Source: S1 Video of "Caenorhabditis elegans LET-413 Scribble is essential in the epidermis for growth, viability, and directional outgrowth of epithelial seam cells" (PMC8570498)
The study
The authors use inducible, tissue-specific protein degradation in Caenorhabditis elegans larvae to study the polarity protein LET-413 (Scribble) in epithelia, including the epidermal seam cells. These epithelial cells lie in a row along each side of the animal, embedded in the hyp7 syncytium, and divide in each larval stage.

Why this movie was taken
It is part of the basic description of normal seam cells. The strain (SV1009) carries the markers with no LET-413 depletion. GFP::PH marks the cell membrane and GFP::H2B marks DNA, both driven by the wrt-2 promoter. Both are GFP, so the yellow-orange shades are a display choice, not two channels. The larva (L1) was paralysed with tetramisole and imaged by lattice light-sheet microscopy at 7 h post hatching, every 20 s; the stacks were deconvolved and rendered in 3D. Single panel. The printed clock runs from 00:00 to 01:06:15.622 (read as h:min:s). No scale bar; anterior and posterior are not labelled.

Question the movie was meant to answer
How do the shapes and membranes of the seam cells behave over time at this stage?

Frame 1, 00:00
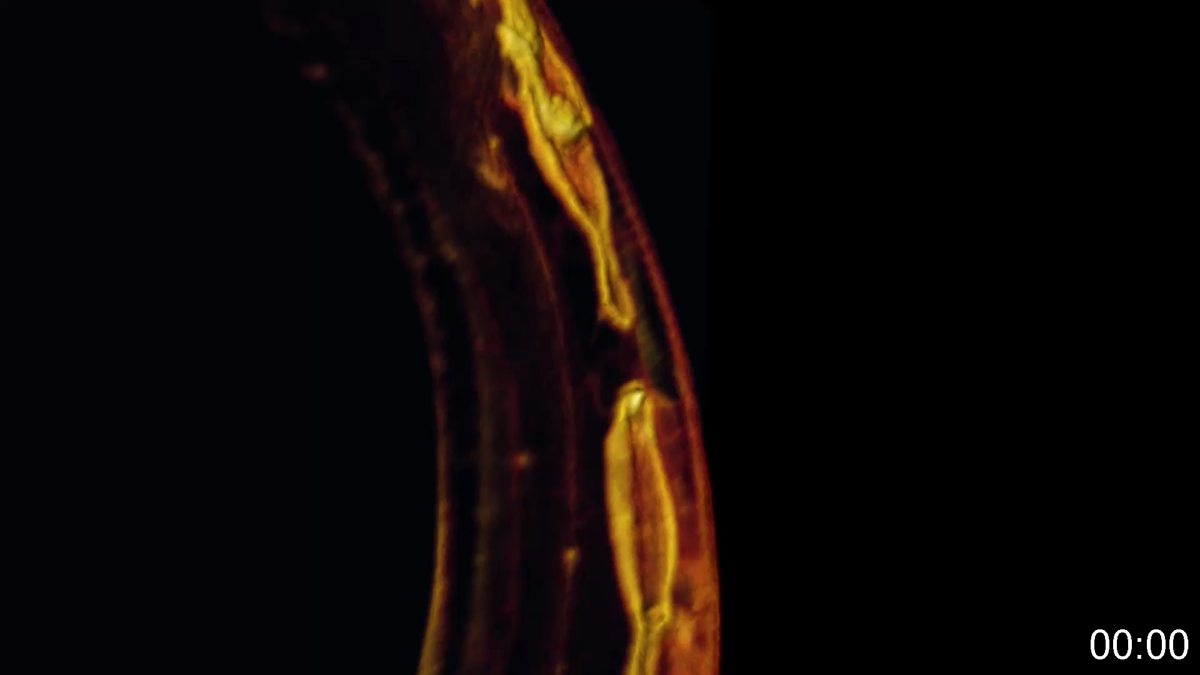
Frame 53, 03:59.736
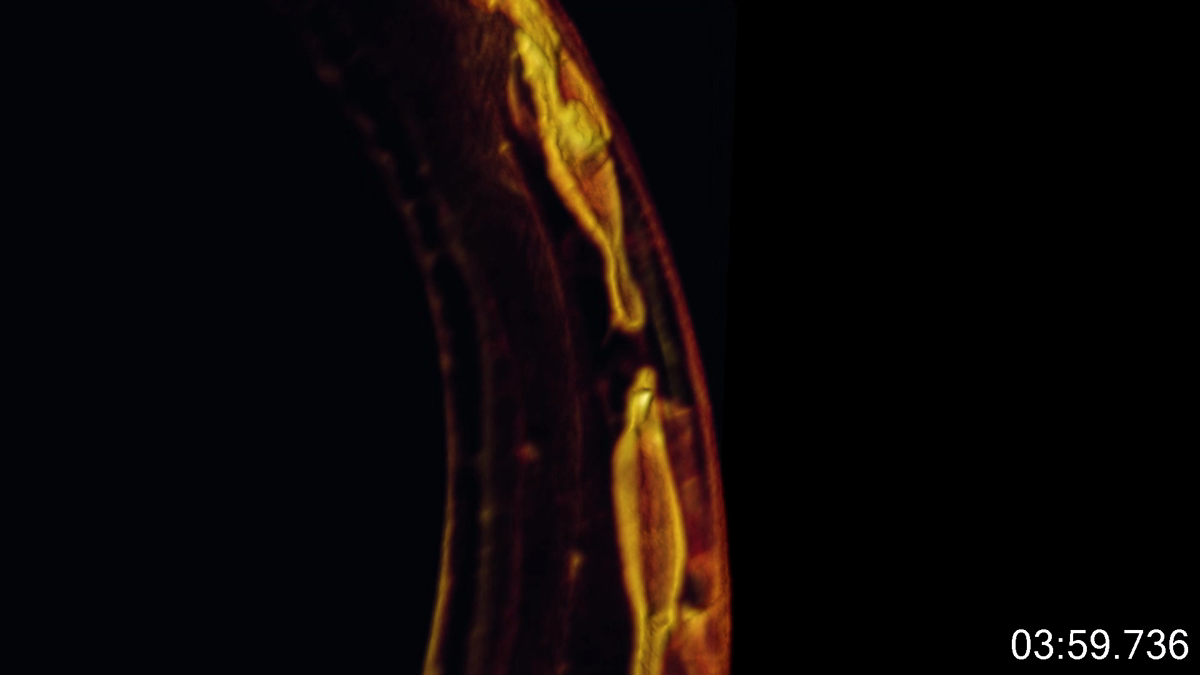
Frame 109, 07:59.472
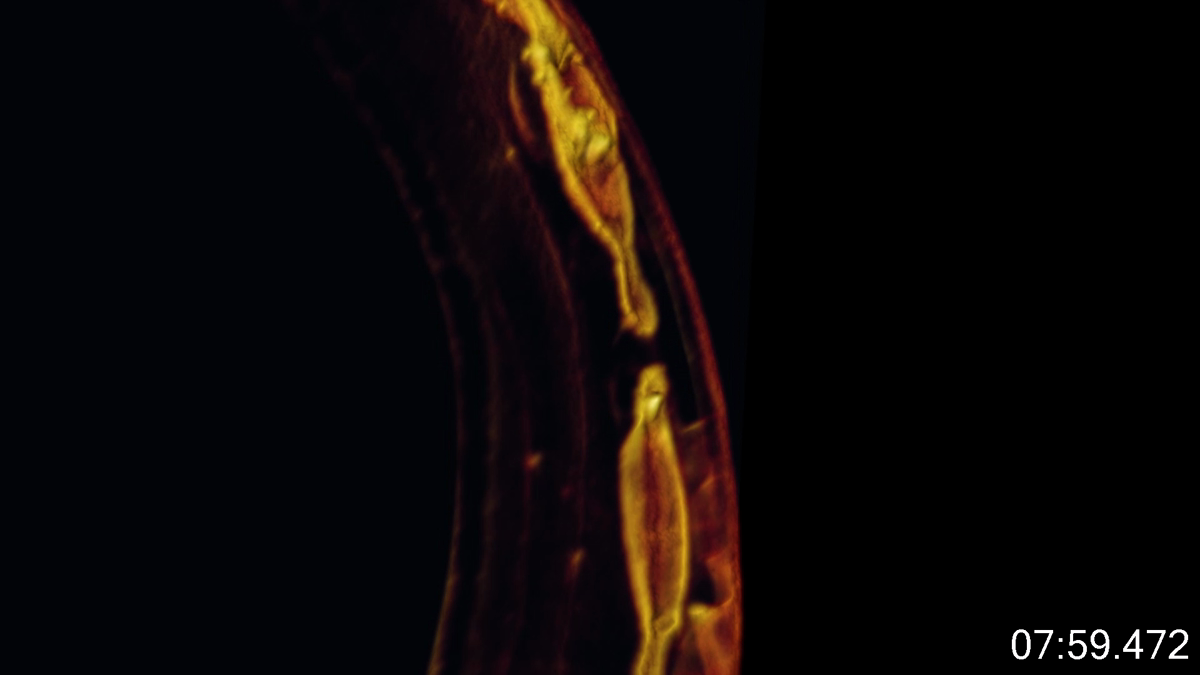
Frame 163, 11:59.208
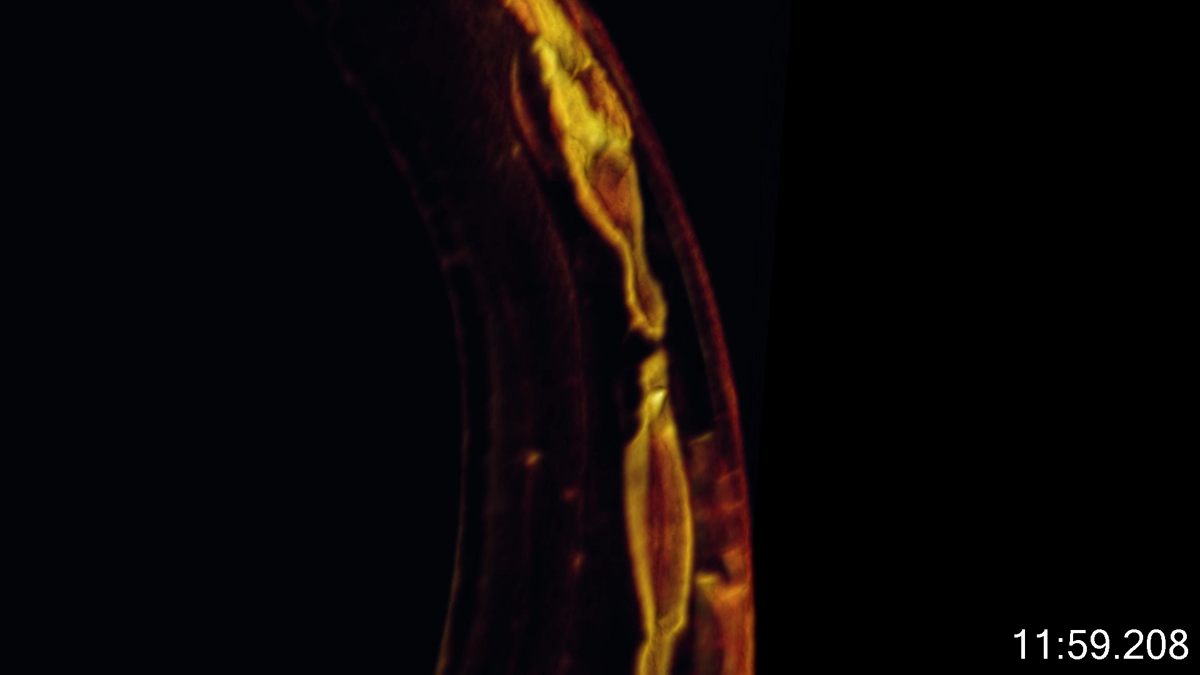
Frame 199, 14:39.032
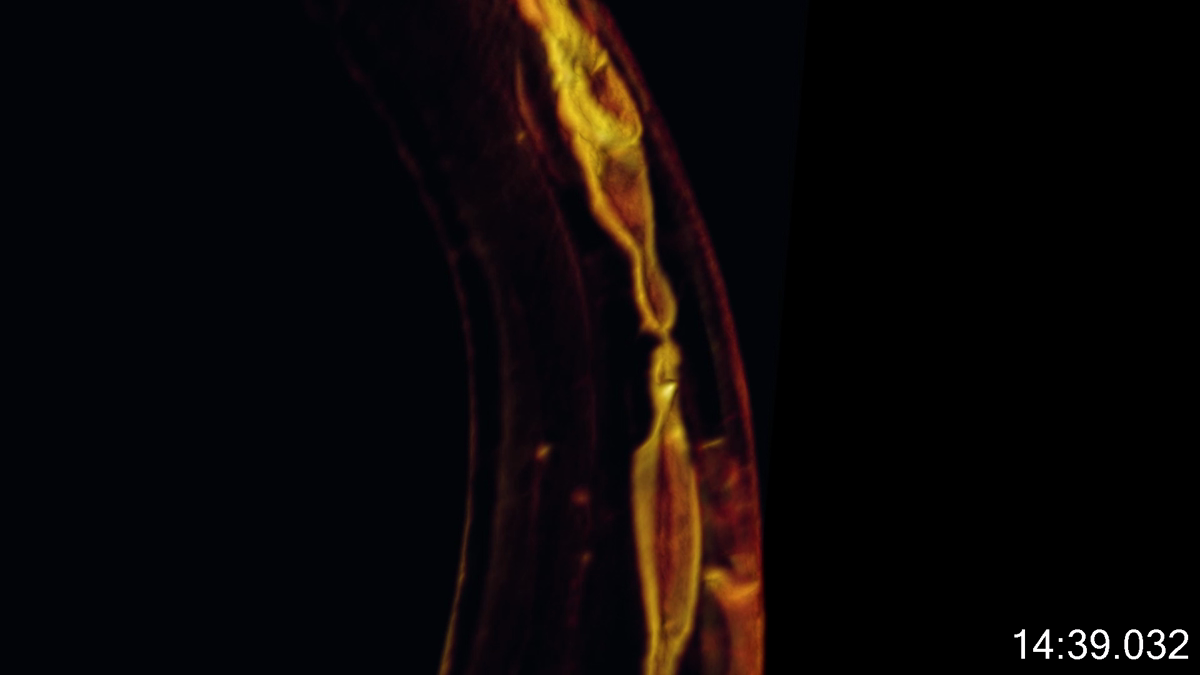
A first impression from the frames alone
A mark at the old tip stays fixed while new process grows beyond it, possibly a division scar. Seen: the bright spot starts at the facing end of the spindle-shaped cell. The tip then extends past it. A short bright slit stays mid-process to the last frame (still clear in frames 721-901), at nearly constant distance from both the cell body and the join. The notes said it blends away; it dims but a discrete slit remains. It therefore behaves like a material landmark, which would place most new growth distal to it and almost none after contact. Known: a posterior seam daughter bears the former contact with its sister on its anterior end. Inference: the mark could be a midbody remnant, an old junction patch or an anchored fold that records where the departed sister was attached, and might act as the site from which the protrusion starts. The link from the early spot to the later slit is strong but not tracked frame by frame here.

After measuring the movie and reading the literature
Bright mark stays put as cell arm grows
In one worm skin cell, a bright spot near the cell's end stays traceable for 66 minutes while the cell's arm grows out beyond it to meet its neighbour; what the spot is, and whether other cells have one, cannot be told from this movie.

After each larval division, the seam cells left in the row must reach across the gap made by their fused sisters. This movie shows one spindle-shaped seam cell doing so in a normal L1 larva. The first reader noticed a bright membrane spot that stays behind as the arm grows, and suggested a scar of division.

What cannot be tested comes first. There is one cell, one animal and one rendered view; no junction or midbody marker; no anterior label; and imaging starts after division. The identity and cause of the spot therefore stay open.

The spot itself is real and is one object. It was followed through all 451 decoded frames without a jump. Tracking backwards reaches the same object, and none of 8 control seeds was drawn to it. The early spot and the late slit are thus the same feature, the link the first reader lacked.

Before contact, the tip moves from 18 to 47 px beyond the spot in about 13 min. After contact, the spot-to-join distance stays at 46-51 px. The claim of a constant distance to the cell body fails: spot to shoulder rises from 46-49 px after first contact to about 70 px. Only part of this need be lengthening. The spot to the far end of the body gains 12 px and the shoulder shifts by about 5 px. A control length in the neighbour changes by 19 px before frame 501, though it is steady afterwards while the segment behind the spot still lengthens. A switch of growth from tip to base is possible, not shown.

The spot also loses its glare within about a minute, some four minutes after first touch, while the neighbour is unchanged and the body barely dims. With its wedge shape and dark distal edge, this fits best a membrane fold or step at the old cell end. That is inferred, and a single event cannot show that contact flattened it. A remnant of another contact is a serious rival: a dim neighbour, probably a P cell, lies beside the spot early on, and the paper's junction images show a bright corner spot in a control seam cell at 7 h. A division scar is possible but unsupported.

The paper uses the movie only to show dynamic extensions; none of the figures and supplements viewed shows such a mark. The other movie cannot test it. In the nearest midbody case, the material rides at the growing tip, the reverse of this. Raw stacks of several cells, and imaging from division with junction and midbody markers, would decide.

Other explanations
1) Remnant of another contact, e.g. the retracting P cell or an old junction corner (about 20%). For: in frames 1-61 a dim neighbour, probably a P cell, meets or nearly meets the seam cell beside the spot, and it separates by about frames 81-121; at 7 h the paper's DLG-1 and LET-413 belts touch a crossing ventral junction, and a bright DLG-1 spot lies at one corner of a control seam cell (Fig 5F, S4 Fig). Against: the spot does not change when that neighbour leaves; no junction marker in this movie.
2) Division scar, midbody remnant or old sister contact (about 10%). For: starts near a cell end and persists. Against or missing: anterior unlabelled, so it is unknown whether this end faced the sister; no marker; imaging starts after division.
3) Membrane-rich deposit or vesicle (about 10%). For: discrete, persistent. Against: edge line and elongated slit look like relief.
4) Rendering effect (about 10%). The volume is visibly reoriented during the movie, and shading may exaggerate the highlight. Against: two-way tracking, neighbours unchanged when the spot dims, slit seen in later orientations.
The idea that the spot is where the protrusion starts is untested: growth is already under way at frame 1.

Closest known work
Nearest: PMC8570498 (source; passages opened): same movie, same extension and reattachment. Left as new: a trackable mark inside one process and segment distances either side of it.
PMC7181193 (passages opened): L1 seam junction projections inherited by the anterior daughter while P cells retract; it explains the neighbours but reports no mark in the posterior daughter's process.
PMC6983721 (passages opened): midbodies in C. elegans sensory precursors cluster apically before dendrite extension, with NMY-2 persisting at the dendrite tips; different tissue, and there the material travels with the tip.
PMC8105389 (passages opened): seam cells reconnect after division, and contact is proposed to stop elongation; it does not resolve parts of the process.
PMC5087666 (listing only, not opened): midbodies are released, phagocytosed and degraded in C. elegans.

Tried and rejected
First crop missed the cell; a script failed on a frame key. Global bleaching or display change as the cause of the abrupt dimming: rejected. Spot vanishing and a second fold appearing later: rejected by two-way tracking with control seeds. First rear-junction tracker slid along the edge and was discarded; straightened kymograph fails after about frame 740; template tracking replaced it (lowest correlation 0.91). It reduced my earlier claim: part of the spot-to-shoulder increase comes from the shoulder shifting, and the left shoulder moves down the body in the overlays. Tip readings of 62-65 px after frame 811 are threshold failures. Anterior could not be fixed. Searches found no match.

